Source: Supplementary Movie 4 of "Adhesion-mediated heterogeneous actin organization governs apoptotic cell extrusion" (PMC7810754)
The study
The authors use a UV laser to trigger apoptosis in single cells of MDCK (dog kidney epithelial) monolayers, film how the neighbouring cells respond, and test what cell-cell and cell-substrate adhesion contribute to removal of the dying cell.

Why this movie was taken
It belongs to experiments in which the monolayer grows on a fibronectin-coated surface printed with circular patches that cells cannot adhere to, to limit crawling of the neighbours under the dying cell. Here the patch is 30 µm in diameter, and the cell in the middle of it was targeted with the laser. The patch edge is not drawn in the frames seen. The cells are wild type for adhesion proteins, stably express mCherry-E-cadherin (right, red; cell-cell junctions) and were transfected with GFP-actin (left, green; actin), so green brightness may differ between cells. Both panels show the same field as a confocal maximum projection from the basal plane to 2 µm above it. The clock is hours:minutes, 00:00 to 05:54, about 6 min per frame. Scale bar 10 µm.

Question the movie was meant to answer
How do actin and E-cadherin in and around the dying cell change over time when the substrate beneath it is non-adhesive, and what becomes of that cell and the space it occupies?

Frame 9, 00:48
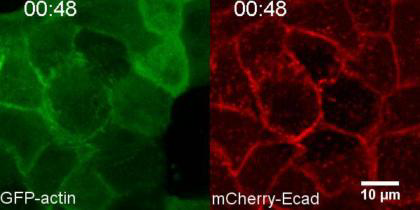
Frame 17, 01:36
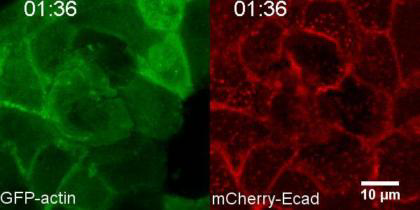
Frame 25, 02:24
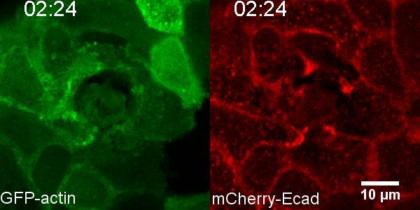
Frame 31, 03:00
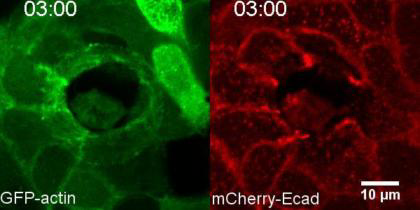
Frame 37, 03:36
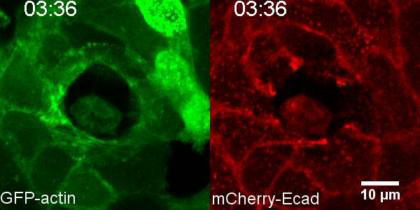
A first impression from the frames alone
The smooth sheet may be part of the dying cell (a giant basal bleb or spread fragment), not a neighbour's lamellipodium. My notes read this sheet as neighbour lamellipodia. It is uniform and sharp-edged, without visible ruffles or fibres. At about 02:00 diffuse mCherry haze, the feature that marks the dying cell, lies within its area. At 02:18 the lump it collapses into seems to carry the same haze as the rounded body beside it. A membrane bleb or a lobe of the dying cell would look smooth, spread without integrin grip, and then round up or be pulled back. The 'failed neighbour advance' would then be the dying cell spreading and recoiling. The straight E-cadherin border crossing the area from 01:54 still favours neighbours meeting there, so both could overlap in the projection.

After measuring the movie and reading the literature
Dying cell may spread beneath its neighbours
In one filmed cell death, a smooth flat lobe spreads outward from the dying kidney cell across the footprints of two neighbours for about half an hour, then rounds up as a gap opens; it looks more like a bulge of the dying cell than a neighbour crawling in, but no label shows whose it is.

Whose sheet this is could not be tested: that needs different labels on target and neighbours, single planes and a death marker, and the movie has none. What follows is one event in one cell.

A kidney cell was killed on a 30 um patch that cells cannot grip. About an hour and a half later a smooth, sharp-edged area appears on its lower right, stays for about half an hour and rounds into a lump as a hole opens.

The sheet is real. Between 01:30 and 01:36 its lower edge jumps about 5 um and then holds until 02:12. Red rises clearly over two neighbours' footprints and green rises clearly over one; over the other the green rise is near the noise. Just outside the sheet those neighbours do not change in green. Rounding has begun by 02:12, a frame earlier than reported.

Several tests went against the reader's arguments. The red haze is no brighter than ordinary cytoplasm, and neighbours are equally smooth. Edge roughness did not separate the sheet from the known lamellipodia of Movie 1. The lump is not seen being pulled back into the dying cell; it lies outside the opening hole and fades. The sheet also lasts long for a bleb.

Direction and brightness favour the dying cell. The edge moves outward across the right and lower neighbours, where a lamellipodium of theirs should move in. It is greener than the lower cell and redder than the right one. Their shared E-cadherin border runs through it and extends inward, then springs back. Just before, a small rounded lobe pops out on the same side and mostly withdraws. I infer a lobe of the dying cell at about 60%; a left-hand neighbour crossing right under the target, at about 28%, is not excluded. The neighbours' own advance is not abolished: their junctions converge and recoil.

None of the five other movies opened shows such a sheet by eye on sampled frames, though none repeats the condition; Movie 7 has small round lobes beside the target.

The parts of the paper read do not describe the sheet. Fig. 6a shows this cell but jumps from 01:03 to 02:18, and the legend lists other events. Supplementary Fig. 9a was not available. Apoptotic blebbing is well known, and large blebs without adhesion are reported in living cells (abstracts only). This is a plausible, unproven new case of a known behaviour.

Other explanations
RIVAL A (about 28%): a lamella from a bright left or upper-left neighbour crossing the whole target and coming out on the far side. For: similar green and red, rich actin on the left, a speed a lamellipodium could reach, long persistence. Against: the edge appears on the far side in one 6 min step, where a rounded lobe had just come and gone, over ground that cells are said not to grip. Not excluded.

RIVAL B (about 7%): the right or lower neighbour advancing, as in the first reader's earlier notes. Against: direction and brightness. Their junctions do close in, so neighbours were moving inward too, but the sheet is not clearly their edge.

RIVAL C (about 5%): focus shift or codec artefact. Against: both channels change within a sharp-edged shape in 6 of 6 frames while nearby boxes stay flat. Codec blocks explain only the straight steps.

WITHIN THE LEADING READING: an attached lobe and a cut-off fragment cannot be separated; whether the lump was moved, lifted out of the 2 um slab or engulfed is unknown.

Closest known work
PMC7810754 (source) is the only paper opened, in passages plus Fig. 6. Same cell; the sheet is not described in what was read.
The remaining papers were read as search abstracts only, so they are leads and not tests:
PMC11139034: caspase-cleaved ROCK1 drives contraction and blebbing in apoptosis. Same: apoptotic blebs. Differs: not an epithelial sheet.
PMC4522647: cells confined in a non-adhesive environment make a very large leader bleb. Same: large bleb without adhesion. Differs: living migrating cancer cells.
PMC3989058: review of pressure-driven blebs versus lamellipodia.
Kuipers et al. 2014 was seen only as a citation in the peer review file; the title search did not return it.
Left as possibly new: one broad lobe spreading outward over neighbours' footprints on a non-adhesive patch, in one cell.

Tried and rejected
Red haze as an identity mark: came out against; ordinary cytoplasm has the same level. Smooth texture: came out against; neighbours are equally smooth. Edge roughness versus the known lamellipodia of Movie 1: no separation (tortuosity 1.15-1.29 versus 1.17-1.35). Dark groove at the sheet/right-neighbour boundary: row minima are biased low and frames 14-16 resemble 17-18, so not used. Green rise over the right neighbour: only about the size of the noise. Area over the lower neighbour after 02:24: contaminated by hole-edge actin and the drawn arrows of 02:36, so the lump's fate cannot be measured. Ridge tracing of the border: too noisy.

